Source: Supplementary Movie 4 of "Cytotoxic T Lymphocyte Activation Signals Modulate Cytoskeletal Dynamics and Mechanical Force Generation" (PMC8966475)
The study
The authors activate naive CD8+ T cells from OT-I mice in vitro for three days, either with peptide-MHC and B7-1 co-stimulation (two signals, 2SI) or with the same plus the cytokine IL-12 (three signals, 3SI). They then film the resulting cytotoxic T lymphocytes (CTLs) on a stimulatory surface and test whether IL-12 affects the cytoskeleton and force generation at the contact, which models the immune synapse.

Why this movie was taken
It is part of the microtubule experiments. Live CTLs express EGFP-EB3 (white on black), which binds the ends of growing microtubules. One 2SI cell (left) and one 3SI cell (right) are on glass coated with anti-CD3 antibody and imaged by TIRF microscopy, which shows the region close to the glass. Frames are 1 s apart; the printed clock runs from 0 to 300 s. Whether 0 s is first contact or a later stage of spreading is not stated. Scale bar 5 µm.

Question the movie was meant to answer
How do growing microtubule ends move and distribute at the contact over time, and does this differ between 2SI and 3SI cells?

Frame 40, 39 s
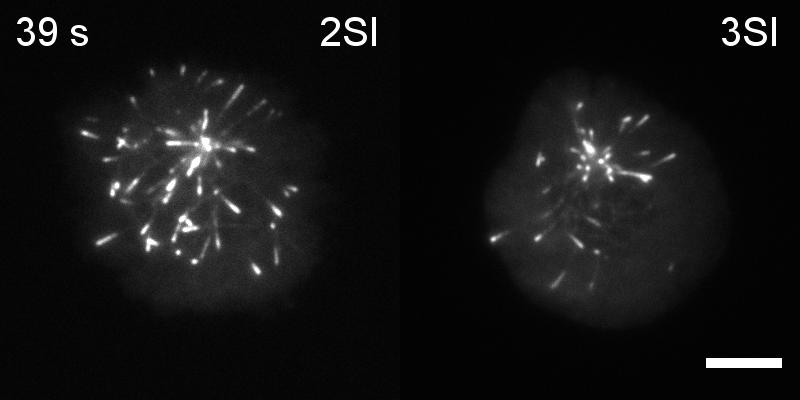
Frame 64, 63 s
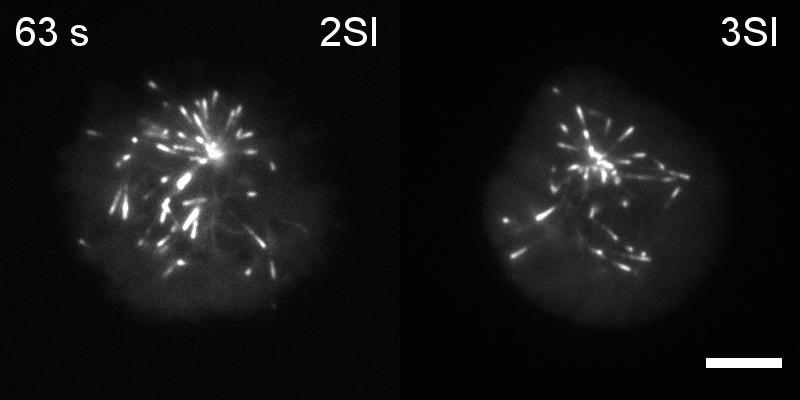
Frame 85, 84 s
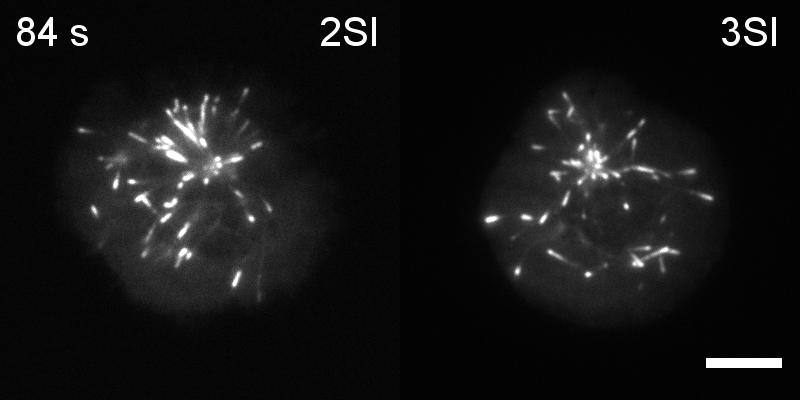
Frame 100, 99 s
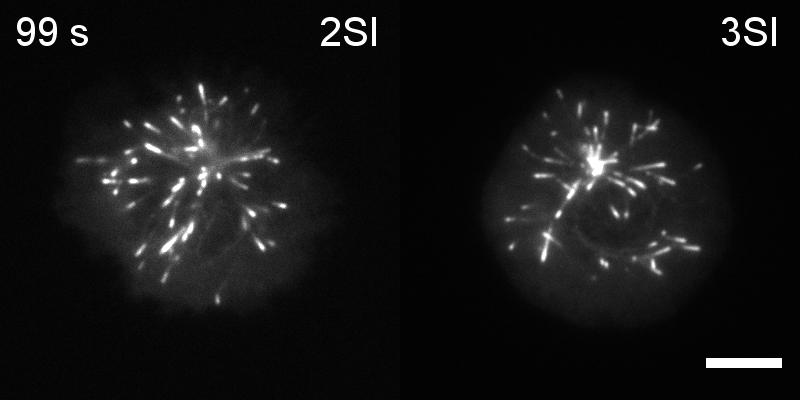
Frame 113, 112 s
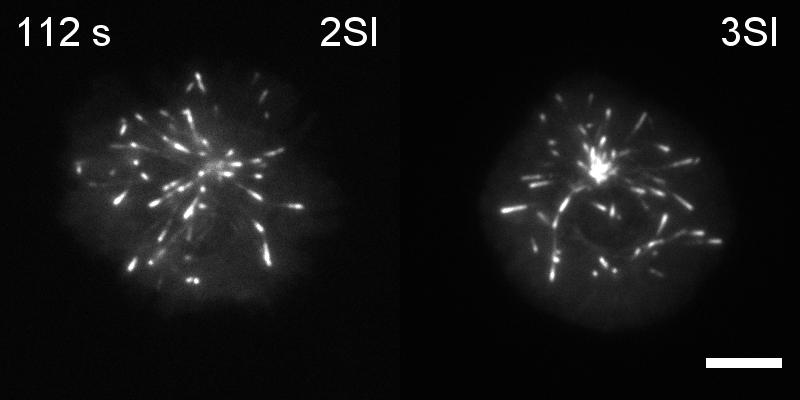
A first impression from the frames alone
Unusually thick, bright EB3 tips creep at about half the common growth speed and last tens of seconds. Seen: a fat tip leaves the focus three times and advances slowly. From close-ups I estimate about 2 µm in 34 s, 1.8 µm in 34 s and 0.9 µm in 17 s, or roughly 0.05-0.06 µm/s each time. Most thin comets advance at about 0.1 µm/s or more. Established: in simple cases a slower end carries a shorter, weaker EB comet, so bright and slow is the opposite of expectation. Inference: several microtubules may advance as one bundle, limited by shared resistance or by antiparallel or parallel cross-linkers. Alternatively, a distinct tip state may load more EB3 while growing slowly. The thick tip near 224-229 s moved faster (about 0.15 µm/s) before stalling, so the rule is not absolute.

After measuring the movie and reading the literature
Thick microtubule tips are real, not unusually slow
In one T cell three fat, bright EB3 spots do creep outward for about half a minute, but tracking shows that all three move within the range of ordinary microtubule ends in that cell (two at typical speed, one on the slow side), so there is no sign that thick tips as a group are slowed.

A cytotoxic T cell spread on anti-CD3 glass sends microtubules outward from a focus, and EB3 marks each growing end. The first reader saw three fat, bright ends in the 2SI cell creeping at half the normal speed and proposed that bundling, or a special EB3-rich state, slows them.

What cannot be tested comes first. There is no tubulin channel and the fat tips are clipped, so the microtubules in each cannot be counted. No other movie of the paper shows EB3.

The fat tips exist, 3 of 3. Close-ups and kymographs show continuous objects leaving the focus region for 26-33 s. Apparent widths are 666, 526 and 493 nm against a typical 329 nm. Allowing for clipping, they are 483, 374 and 369 nm against 292 nm, so only the first remains clearly exceptional.

The slowness fails. They advance at 0.082, 0.039 and 0.072 µm/s. Ordinary outward growth in this cell has median 0.074 µm/s, and 23% of windows reach 0.1. The fat tips lie at percentiles 58, 17 and 47; nearby thin comets move at 0.067, 0.052 and 0.056 µm/s. Two are ordinary and one is on the slow side. The tracker measured synthetic comets of 0.05-0.20 µm/s accurately, though it missed 12 of 43 of the fastest.

There is no general rule in the 2SI cell: speed rises weakly with intensity (rho +0.19) and is unrelated to width (+0.07). In the 3SI cell intensity is flat and width weakly negative (-0.14), which counts against me. The stated refutation, no negative relation between tip intensity and speed, is met in these two cells.

What are the fat tips? One of three divides clearly, from about frame 180, into tandem comets. One breaks up among crossing comets, and one does not divide before the movie ends. An automated test found no excess of new tracks beside wide comets in the 2SI cell (24 of 83 against 121 of 512, p=0.33); an excess in 3SI may reflect crowding. Several coincident ends growing at ordinary speed remains my best inference, at about 0.65; a single bright comet widened by clipping is the main rival, especially for the third.

The paper reports speeds only; Fig 4E includes these values and Fig S5A appears to show this cell. A positive relation between EB comet length or signal and growth is published (PMC8606533; PMC6398475). What is left is one slow event among three, insufficient to claim bundle drag.

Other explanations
1. Bundle slowed by shared resistance or cross-linkers (first reader). For: 1 of 3 (episode 2) is slow, 0.057 falling to about 0.03 µm/s; 3SI width-speed rho -0.14. Against: 2 of 3 are at or above local thin comets; no such relation in the 2SI cell. 0.1. 
2. One end in a special state with more EB3 and slow growth. For: number of ends unknown. Against: speeds are not low as a group; 1 clear division. 0.05. 
3. One bright ordinary comet, widened by clipping and crowding. For: corrected widths of episodes 2 and 3 are 374 and 369 nm, inside the upper tail of ordinary comets; episode 3 never divides; split test negative in 2SI. Against: episode 1 stays at 483 nm; episode 2 divides. 0.25, most likely for episode 3. 
4. Successive unrelated comets. Against: continuous kymograph bands. 0.03. 
5. Tracker bias to slow objects. For: 31/43 recovered at 0.20 µm/s. Against: recovered speeds are accurate; the loss is too small to double the median.

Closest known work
Nearest: PMC8606533 (opened): EB-3 comet length correlates positively with growth velocity in HT1080 and U-118 cells, R up to 0.47. Same: weak to moderate positive relation in cells. Differs: length not intensity, single comets, other cells, faster growth. 
PMC6398475 (opened): in vitro EB1, EB2 and EB3 tip signals correlate with assembly rate; purified single microtubules. 
PMC8966475 (source, opened): speeds only. 
PMC8284659 and PMC8500333: abstracts only, axons and central spindle. 
Left as new: nothing established; only the untested single slow event.

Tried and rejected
Whole-track speed against intensity mixed in focus objects and identity switches; replaced by outward windows. Fixed-threshold tracking lost episodes 1 and 2 at the lower threshold and jumped back at the split of episode 2; replaced by local peaks and kymographs. Local 'bright' sets may contain the fat tips and are not used. Following the two parts of episode 2 failed: both trackers converged on one point, so 0.044 and 0.089 µm/s are invalid. The automated split test found no wide-thin difference in 2SI and one in 3SI. In this pair the 3SI cell has slower outward windows (0.059 against 0.074), opposite to the paper's pooled result; one cell each, not pursued.

